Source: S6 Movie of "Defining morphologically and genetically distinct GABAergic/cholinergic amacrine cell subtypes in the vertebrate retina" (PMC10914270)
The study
The authors examine retinal amacrine cells that carry both GABAergic and cholinergic markers in larval zebrafish, using transgenic lines, gene disruption, calcium imaging and a behaviour test.

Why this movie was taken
It is part of the optokinetic reflex test, in which eye movements are recorded while a grating drifts past the fish. The larva is 7 dpf, TgBAC(sox2:gal4ff; uas:nfsB-mNeonGreen) in the caption (Methods say nfsB-mCherry), treated with metronidazole, which kills cells expressing nfsB; this is meant to ablate sox2+ amacrine cells. S7 Movie is the control without metronidazole. The unanaesthetised larva is held in agarose, with the agarose around the rostrum and eyes removed. Single greyscale panel showing both eyes; no fluorescent marker is shown. The label reads "sox2+ type-ablated". The grating is not visible in the frames supplied. Recording was at 30 frames per second, with 5 s blank periods before and after the grating; the file repeats frames (about 425 distinct of 1700) and no clock is seen, so real timing is unsure. Scale bar 100 µm.

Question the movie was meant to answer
How, if at all, do the eyes of a larva treated this way move during the drifting-grating test?

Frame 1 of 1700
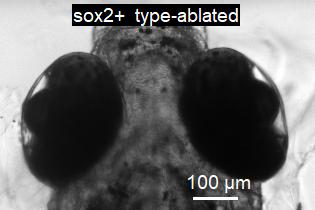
The larva's optokinetic system links the retina to the muscles that turn the eyes. Photoreceptors and bipolar cells drive retinal ganglion cells, amacrine cells shape their responses, and the pretectum passes motion signals to the oculomotor and abducens motor neurons, whose muscles rotate each eye horizontally. Normally the eyes track a drifting grating slowly, then reset with a fast saccade, which keeps the image steady on the retina. In mammals, starburst amacrine cells, which release both GABA and acetylcholine, give ganglion cells their direction selectivity, and losing them abolishes this reflex. The test asks whether zebrafish need their sox2+ amacrine cells in the same way.

Here nfsB should have turned metronidazole into a toxin inside sox2+ cells, but the retinal pigment epithelium hides the retina, so the ablation cannot be checked. Both eyes keep their overall shape, with lenses bulging laterally beneath clear corneas, so there is no gross collapse. Their long axes converge slightly toward the rostrum, giving a mildly nasal resting posture. One frame cannot show whether they are moving, and if the file starts with the recording, this is probably the blank period. Rotation of the lens and eye axis relative to the head will be the readout.

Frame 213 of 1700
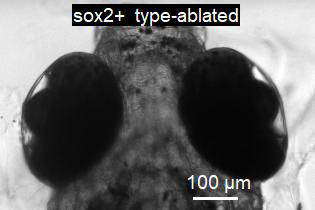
Both eyes hold their gaze over this interval. The lenses and long axes keep the same angle to the head at each sampled moment, with no slow following and no displaced posture left by a saccade. The oculomotor and abducens motor neurons are probably holding a steady balance of tone in the eye muscles. A brief movement that returned to the start between samples could be missed.

The larva is not wholly inert: the tissue edge at the rostrum narrows slightly and shifts back and forth while the eyes stay put, probably from jaw or ventilatory movements. That argues against complete paralysis, but does not test the eye muscles.

This stillness cannot yet be credited to loss of sox2+ amacrine cells. With uncertain timing, the interval may lie wholly or partly in the blank period, when even an intact larva could keep its eyes still.

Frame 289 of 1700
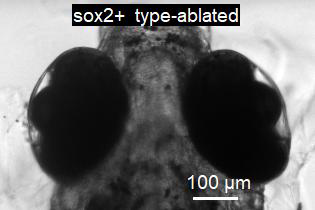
The larva begins to track: after a still start, both eyes turn slowly in the same rotational sense, and body jolts accompany the first resets. From about frame 240 the scale-bar eye turns temporally by about 2 degrees while the head is still, then flips nasally by about 5 degrees, and the body jolts at once. Over the next 20 to 25 file frames it turns temporally again by about 6 degrees, while the other eye turns nasally by about 5. Just before the end both eyes are reset in the opposite sense by roughly 8 degrees during a second, larger lurch that smears the head over tens of micrometres. The head ends about 10 µm from where it began, turned by only about a degree, so it cannot account for the eye rotation.

Abducens drive to the scale-bar eye's lateral rectus, coupled to the other eye's medial rectus, probably produces the slow turns. Burst neurons probably fire the resets, and the jolts are probably attempted swims against the agarose.

The sudden change from stillness to slow following suggests that the unseen grating has begun to drift. The movements are still small and partly mixed with the jolts, so spontaneous drift and saccades remain possible, and vestibular signals may have shaped the second reset.

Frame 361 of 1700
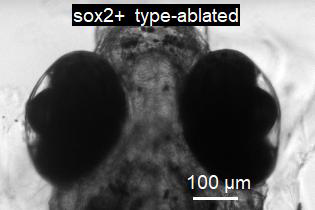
The larva follows again, now through a wide angle, and ends the turn with a clear reset of both eyes. The eye beside the scale bar rotates temporally by roughly 25 degrees: its caudal end swings toward the head, its lens turns from slightly rostral to more lateral, and its long axis comes closer to parallel with the midline. The other eye rotates nasally by about half as much, so both turn in the same rotational sense. At the very end both flip back quickly, the scale-bar eye by about 15 degrees and the other by about 10. The pigment spots between the eyes shift only slightly, so head movement cannot explain the rotation.

Abducens drive to the scale-bar eye's lateral rectus probably produces the slow turn, and internuclear neurons recruit the other eye's medial rectus. The slow turn followed by a fast, opposite flip repeats the direction of the small cycles just before, which is how optokinetic tracking looks.

The two eyes differ in size of turn. Larval eyes also drift faster temporally than nasally in the dark [PMC5050213], so a smaller nasal turn need not mean that one eye is failing to track. Spontaneous drift is less likely than before but not excluded; further cycles in one direction would favour tracking.

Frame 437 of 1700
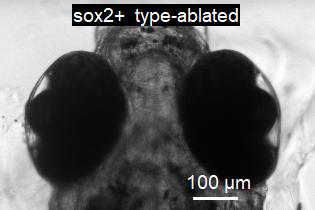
The larva repeats the cycle with both eyes, as in optokinetic tracking. After a slight further return, the eye beside the scale bar rotates temporally by about 15 degrees, its caudal end swinging toward the head, while the other eye rotates nasally by about 11 degrees. The eyes therefore turn in the same rotational sense. Both then flip back quickly to nearly their starting posture, about 75 file frames after the last reset, while the head landmarks stay in place.

Abducens drive to one lateral rectus, coupled to medial rectus drive in the other eye, probably produces the slow phase. Hindbrain saccade circuits probably trigger the reset. Repetition in the same direction and coordination of the two eyes make spontaneous drift less likely.

If the grating is drifting in this direction, enough direction-selective signal still reaches the pretectum without the targeted amacrine cells. Incomplete ablation could also preserve it, and any loss of tracking gain needs the untreated control.

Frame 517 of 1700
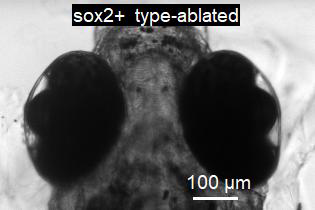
The larva completes another full optokinetic cycle, with both eyes taking part much as in the last one. From the reset posture, the eye beside the scale bar turns temporally by about 15 degrees, its lens swinging caudally, while the other eye turns nasally by about 11. The scale-bar eye's rotation builds over the first two-thirds of the interval and then stops in a hold, while the other eye goes on turning slowly for a little longer. Near the end both eyes flip back together to almost their starting posture, while the pigment spots on the head stay still.

The hold in one eye probably means that its muscle drive is approaching balance with elastic recoil in the orbit, at an eccentric position. Hindbrain burst neurons then probably fire the reset, with the opposite pair of horizontal muscles.

This reset follows the last after about 80 file frames, close to the interval before. Such regular cycles in one direction strengthen the case for tracking of the unseen grating over spontaneous saccades. The reflex therefore appears to survive the treatment, although the extent of ablation and any reduction in gain remain unknown.

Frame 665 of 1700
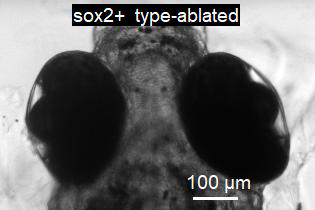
The larva's eyes now reverse their slow rotation, so its optokinetic system can probably track motion in both directions. The eye beside the scale bar first makes another modest temporal turn. From about frame 555 it rotates gradually nasally, by roughly 22 degrees, its lens swinging rostrally and its caudal end moving away from the head. The other eye turns temporally by a similar angle, so the two again rotate in the same sense. They do not keep step: the scale-bar eye leads and then slows, while the other eye speeds up late in the turn. The head landmarks shift only slightly.

The drive has probably switched to the opposite abducens nucleus and its coupled medial rectus motor neurons. The gradual course does not resemble the earlier quick resets, and both eyes go well past the reset posture, so elastic recoil alone is unlikely. The uneven pace suggests that the two eyes are not tightly yoked.

A reversal of the unseen grating would explain this best, and would imply that retinal signals for both directions still reach the pretectum after treatment. Spontaneous drift remains possible, as no reset in the new direction has yet appeared.

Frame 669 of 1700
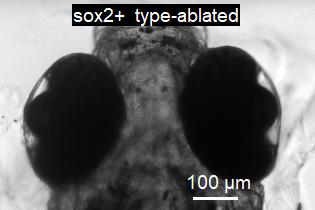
The larva now makes the missing reset, which completes an optokinetic cycle in the opposite direction. The eye beside the scale bar snaps temporally by roughly 15 degrees, its lens swinging caudally, while the other eye turns nasally by a similar or slightly smaller angle. Most of this rotation occurs in one recorded step and is finished by the next, whereas the preceding slow turn took far longer. The pigment spots on the head stay nearly still, so the eyes moved within their orbits.

Hindbrain burst neurons probably fired to the abducens nucleus on the scale-bar side, recruiting that eye's lateral rectus and, through internuclear neurons, the other eye's medial rectus.

This weakens the previous note's alternative of spontaneous drift. Tracking with resets in both directions suggests that motion signals for both still reach the pretectum after treatment, although the hidden grating, unverified ablation and unmeasured gain still limit that conclusion.

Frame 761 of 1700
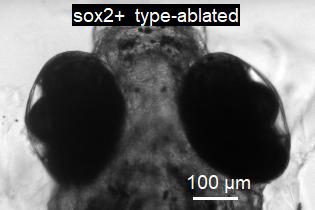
The larva begins a second slow tracking phase in the new direction, re-centring its eyes no further than the reset had left them before following again. The eye beside the scale bar turns gradually nasally, its lens swinging rostrally and its caudal end moving away from the head, while the other eye turns temporally. Each rotates by roughly 15 degrees, and the pigment spots on the head hardly move. The drive is probably again to the other eye's abducens nucleus, coupled through internuclear neurons to the scale-bar eye's medial rectus.

Most of the scale-bar eye's rotation comes in the first half, and then it slows to about a third of its speed. The other eye keeps turning at an undiminished rate almost to the end, with no new reset. A weaker motion signal or a change in the grating should have slowed both eyes, so the scale-bar eye is more probably limited by its own muscle drive nearing balance with elastic recoil.

This turn follows a fast reset and repeats the direction of the preceding slow turn, which further supports tracking over drift. Whether gain is reduced still needs the control.

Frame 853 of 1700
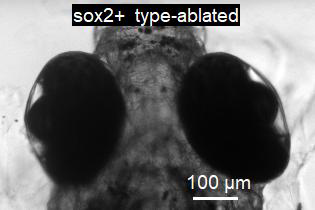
The larva completes another optokinetic cycle in the reversed direction, so its tracking is now sustained this way too. Both eyes reset early: the scale-bar eye flips temporally while the other turns nasally, each by roughly 10 degrees, within a small fraction of the slow-phase time. They then follow slowly again in the opposite sense. The scale-bar eye covers most of its turn by mid-interval and then slows, while the other eye does most of its turning in the second half, until both are back at about the posture they held before the reset. The head landmarks stay still.

The reset comes about 100 file frames after the last and from a similar eccentricity, so hindbrain saccade circuits are probably triggered as eye position builds up. The same staggered pace appeared in the last slow phase: the nasally turning eye leads, then falls behind the temporally turning one. Orbital recoil or a leaky eye-position signal at eccentric gaze probably slows the leading eye, rather than a change in the grating.

Repeated cycles in both directions make it likely that direction-selective signals survive the treatment; ablation efficiency and gain remain unknown.

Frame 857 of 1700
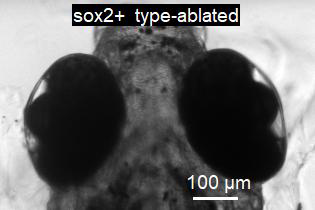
The larva fires another fast reset, closing the slow phase that had just crept out to eccentric gaze. The scale-bar eye flips temporally by several degrees while the other turns nasally by roughly 10 degrees, its lens swinging rostrally. Most or all of the rotation occurs within one recorded step. The pigment spots between the eyes move very little, so the eyes turned in their orbits.

As in the earlier resets this way, burst neurons probably excite the abducens nucleus on the scale-bar side, and internuclear neurons recruit the other eye's medial rectus. The interval since the last reset, slightly under 100 file frames, is similar to the one before, and the eyes had returned to a similar eccentricity, which fits a trigger tied to eye position.

This third reset in the reversed direction again favours tracking over spontaneous saccades. It also shows that the saccade machinery still works, but says nothing new about retinal gain or the extent of ablation.

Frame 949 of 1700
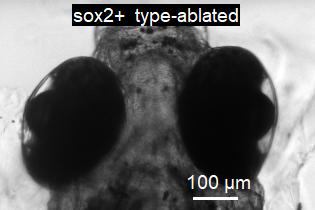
The larva's slow eye rotation changes direction again, back to that of its first tracking cycles. After the reset, the scale-bar eye creeps slightly further nasally until about frame 870. It then turns gradually temporally by roughly 25 degrees, its lens swinging caudally and its caudal end moving toward the head, until its long axis is nearly parallel with the midline. The other eye turns nasally by less than half as much. The scale-bar eye then holds while the other slows. The head landmarks scarcely move.

The drive has probably shifted back to the abducens nucleus on the scale-bar side, coupled to the other eye's medial rectus. This rotation has the same sense as the last reset, but it unfolds over many recorded steps and carries the eyes far past the reset posture, so it is following or drift rather than a saccade. The temporally turning eye again covers the larger angle, as in the first cycles.

A second reversal of the unseen grating fits best. Recoil toward rest after the stimulus stopped could contribute, and a fast reset in the opposite sense, not yet seen here, would favour renewed tracking.

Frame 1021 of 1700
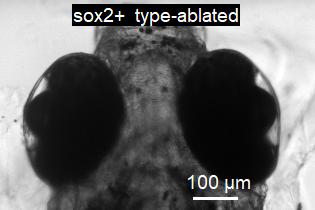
The larva makes the fast reset that the last note was waiting for, then tracks and resets again, so renewed following in the first direction is now well supported over recoil after the stimulus. Early on, the scale-bar eye flips nasally by about 15 degrees, its lens swinging rostrally, while the other eye turns temporally by about 11. Both then rotate gradually the opposite way, until the scale-bar eye regains nearly its earlier temporal posture. A second flip ends the cycle, and the pigment spots on the head barely move throughout.

The burst drive probably now goes to the other eye's abducens nucleus, with internuclear neurons recruiting the scale-bar eye's medial rectus. The resets are nearly 70 file frames apart, close to the 75 to 80 of the first cycles this way and shorter than the 90 to 100 of the reversed direction. The scale-bar eye's temporal following is also faster than its nasal following, which could bring it to a saccade threshold sooner.

Following has thus resumed after two reversals, as expected if the treated retina still signals both directions of motion. The completeness of ablation and any loss of gain remain untested.

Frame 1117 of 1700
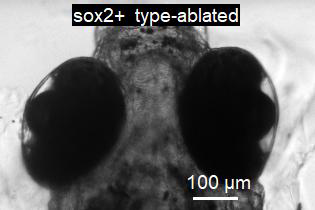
The larva tracks again in the first direction, but now with only a small, incomplete reset. The scale-bar eye barely moves at first, then turns temporally by roughly 15 degrees, its caudal end swinging toward the head. The other eye turns nasally by a somewhat smaller angle. Past mid-interval the scale-bar eye slips back by a few degrees, then creeps temporally again until it is almost as far out as before. The pigment spots on the head stay still.

The slow drive probably still comes from the abducens nucleus on the scale-bar side, coupled to the other eye's medial rectus. The setback falls about 60 file frames after the last flip, as a reset might, and following resumes after it. A small saccade is therefore likely, but brief slippage of the held eye position could look the same at this sampling.

The larva thus ends at eccentric gaze instead of recentring. Saccade size varies normally, so this alone does not indicate a retinal deficit from the treatment.

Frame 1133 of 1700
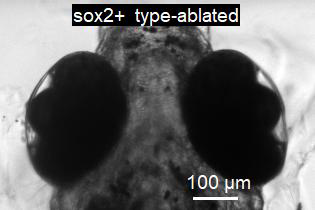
The larva now makes the full reset that was missing at the last note, so recentring was only delayed. The scale-bar eye flips nasally by roughly 15 to 20 degrees, its lens swinging rostrally, while the other eye turns temporally by a smaller angle. The rotation is largely over within about ten file frames, and the head landmarks stay still. Burst drive probably goes again to the other eye's abducens nucleus, with internuclear neurons recruiting the scale-bar eye's medial rectus.

The whole head then lurches briefly toward the other eye's side, by tens of micrometres, and returns to within a few micrometres of its start. Trunk muscles probably contracted in a brief attempted swim. Both eyes keep roughly their reset posture in the head, so this jolt is not tracking.

This is the third body jolt, after two near the first small cycles, and all three came with a reset. A shared command is therefore more likely than chance. In other larvae, turning bouts often follow a saccade within a second and are oriented with gaze, under a hindbrain oscillator [PMC5608914]. Active motor output argues against general debility from the treatment, but does not test the retina.

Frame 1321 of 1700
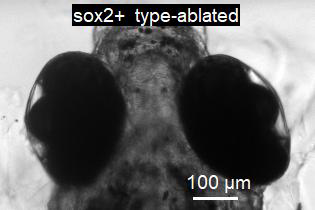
The larva's slow eye rotation changes direction a third time, as expected if its optokinetic system follows another reversal of the unseen grating. After the full reset, the eyes first track the original way: the scale-bar eye turns temporally while the other turns nasally, both slowing toward a stop near frame 1185. They then rotate gradually the opposite way, each by roughly 25 degrees, the scale-bar eye's lens swinging rostrally. Late on, the other eye stops and slips back by a degree or two while the scale-bar eye keeps turning more slowly. The head shifts by only a few micrometres.

The drive has probably moved to the other eye's abducens nucleus and, through internuclear neurons, the scale-bar eye's medial rectus. Both eyes pass well beyond their earlier reset posture, so recoil toward rest cannot explain it alone. Small saccades could be mixed in, and no reset in the new direction is yet visible.

The three direction changes are about 315 file frames apart, which suits a regularly alternating stimulus better than drift. Motion signals for both directions therefore probably survive treatment, although ablation and gain remain unmeasured.

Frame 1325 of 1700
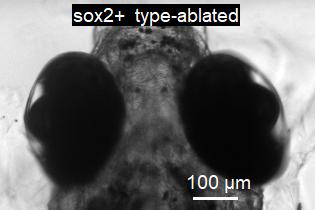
The larva fires the fast reset that the last note was missing, or at least its opening part, so the third reversal is more likely to be optokinetic following than drift. The scale-bar eye jumps temporally by roughly 5 degrees, its lens swinging caudally and its caudal end moving toward the head. The other eye turns only slightly, by a few degrees at most, in the nasal direction. The rotation appears within a single recorded step, and the scale-bar eye's edges are smeared, so the eye was probably still moving during the exposure and the saccade may not be finished. The pigment spots between the eyes stay in place.

Burst neurons probably drive the abducens nucleus on the scale-bar side, with internuclear neurons recruiting the other eye's medial rectus, as in the earlier resets this way. The next frames must show whether the other eye catches up and following resumes. The jump shows that saccade circuits work, but adds nothing about ablation or retinal gain.

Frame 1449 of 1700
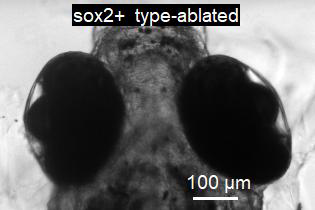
The larva completes the reset and then follows again in the same direction, so the third reversal now has its own tracking cycle. The scale-bar eye turns a further 13 degrees or so temporally and the other eye about 8 degrees nasally, confirming that the earlier jump was only the start of a saccade. The scale-bar eye then rotates gradually nasally, by very roughly 20 degrees, its lens swinging rostrally, while the other eye turns temporally by about 11. Most of the rotation comes in the first two-thirds. The scale-bar eye then only creeps onward and the other eye slips back by a degree or two, while the head landmarks barely move.

The slow drive probably again comes from the other eye's abducens nucleus, coupled to the scale-bar eye's medial rectus. No further reset appears, although earlier ones this way came about 100 file frames apart. Eye position may simply have stopped short of triggering one, or the grating may have stopped: if the closing blank matches the opening stillness, it would begin around here. The hold therefore cannot be read as failing retinal signals.

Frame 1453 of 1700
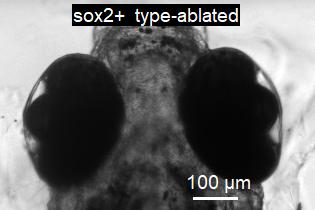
The larva fires the reset that the last note found missing, so the hold at eccentric gaze had only delayed it. The scale-bar eye flips temporally by roughly 15 to 20 degrees, its lens swinging caudally and its long axis coming closer to parallel with the midline. The other eye turns nasally by a smaller angle, and the pigment spots between the eyes stay still. The whole turn takes no more than a few file frames, against more than a hundred for the preceding slow phase and hold.

Burst neurons probably excite the abducens nucleus on the scale-bar side again, with internuclear neurons recruiting the other eye's medial rectus. The reset closes a second cycle in this direction since the third reversal, which favours tracking. The saccade alone cannot show that the grating is still moving, since a larva can also recentre its eyes spontaneously in a blank period. Resumed slow following would be the better evidence; ablation and gain remain untested.

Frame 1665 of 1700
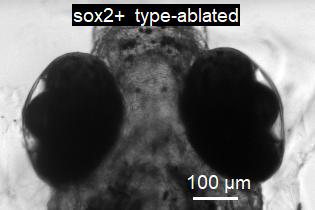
The larva resumes slow following after the reset, then stops tracking and lets its gaze drift partly back. The scale-bar eye first turns nasally by roughly 10 degrees, its lens swinging rostrally, while the other eye turns temporally by about half as much. From about a quarter to a third of the way through, both eyes creep back, the scale-bar eye temporally and the other nasally, each by 5 or 6 degrees, with no reset seen and the pigment spots on the head still.

This creep is several times slower than earlier following and slows further as it goes. The grating has probably stopped, so pretectal drive falls and eye position decays through a leaky hindbrain integrator and orbital recoil. The timing also fits a fourth reversal followed weakly, but the lack of a brisk turn or reset favours the closing blank, which would then start later than I suggested at frame 1449.

Stillness before the cycles and decay after them tie the rhythm to the stimulus. The reflex therefore probably survives in this treated larva; ablation efficiency and gain relative to the control remain unknown.

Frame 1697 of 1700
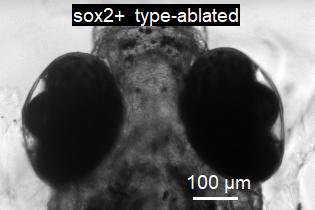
The larva holds both eyes still to the end of the movie, with lenses and long axes keeping their angle to the head and no slow turn or reset. The slow backward creep of the last note has levelled off, so the drive from the hindbrain integrator and the pull of the orbital tissues are probably close to balance. This fits the closing blank period and makes a weakly followed fourth reversal somewhat less likely. The interval is short, though, and the eyes also paused near the ends of earlier slow phases.

Across the movie, this treated larva kept slow following, fast resets and several changes of direction, which is how an intact optokinetic reflex behaves. If the ablation worked, sox2+ amacrine cells are therefore probably not essential for the reflex, unlike starburst cells in mammals. Surviving cells could still explain it, and a reduced gain can only be judged against the control.

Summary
The optokinetic system turns retinal motion signals into eye rotation. Retinal ganglion cells, shaped by amacrine cells, inform the pretectum, which drives abducens and oculomotor neurons; hindbrain burst neurons reset the eyes. All these steps are inferred here from eye posture alone. Times are file frames, because real timing is unsure.

The larva's eyes stayed still to about frame 240. Small slow turns and resets then began, with body jolts near 259 and 286. From 289 to about 555 both eyes followed slowly in the same rotational sense, with resets near 360, 435 and 515. Following reversed at about 555, with resets near 666, 765 and 855. It reversed again at about 870, with full resets near 950, 1018 and 1122, a partial one near 1084, and a third jolt near 1129. A third reversal came at about 1185, with resets near 1325 and 1452. Following resumed briefly, gave way to slow backward drift from about 1515 to 1530, and ended in near stillness by 1697, which probably includes the closing blank.

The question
The treated larva's eyes move as in an optokinetic reflex: both rotate slowly in the same sense, reset quickly, and change direction three times, about 315 frames apart. The untreated larva in S7 also starts at about 240 and changes direction near 540, 860 and 1145, so both larvae probably followed the same stimulus schedule. Stillness before the cycles and slow drift afterwards fit this. The movie clearly answers how this larva's eyes move. It only partly tests the need for sox2+ amacrine cells, because the grating and the ablation are unseen. Over the first two drift periods its typical slow rotation was about 15 to 40% slower than in the S7 larva, but that larva made few resets in the last two periods. One larva each cannot establish a loss of gain.

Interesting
The scale-bar eye turned about twice as fast as its partner in the first direction, when it was turning temporally. In the reverse direction, over 562 to 850, the two eyes turned through similar angles, though at different moments. In S7 the temporally turning eye was also the faster one in each of the first two periods, and larvae in the dark drift faster temporally than nasally [PMC5050213]. A normal temporal bias may therefore explain much of it. The last period (1330 to 1507) did not fit, so uneven stimulation or ablation is not excluded. Tracing more larvae and stimulating each eye separately would test it.

Full resets came about 70 to 80 file frames apart in the first direction around 360 to 1018, but about 90 to 100 apart in the reverse around 666 to 855. Slower nasal rotation of the scale-bar eye could delay the threshold. S7 showed no clear difference between directions, and few cycles make me unsure. Original recordings with a stimulus log, in both groups, would show it.

All three body jolts (259, 286 and 1129) came with an eye reset, and jolts in S7 (766 and 1195) did too. This is unlikely to be chance. Other work found that turning bouts often follow saccades within a second, with a hindbrain oscillator pacing saccades and orienting the bouts [PMC5608914]. I am fairly confident of the pairing, less so that the jolts are swims. Simultaneous tail and eye recording with hindbrain calcium imaging would test this.

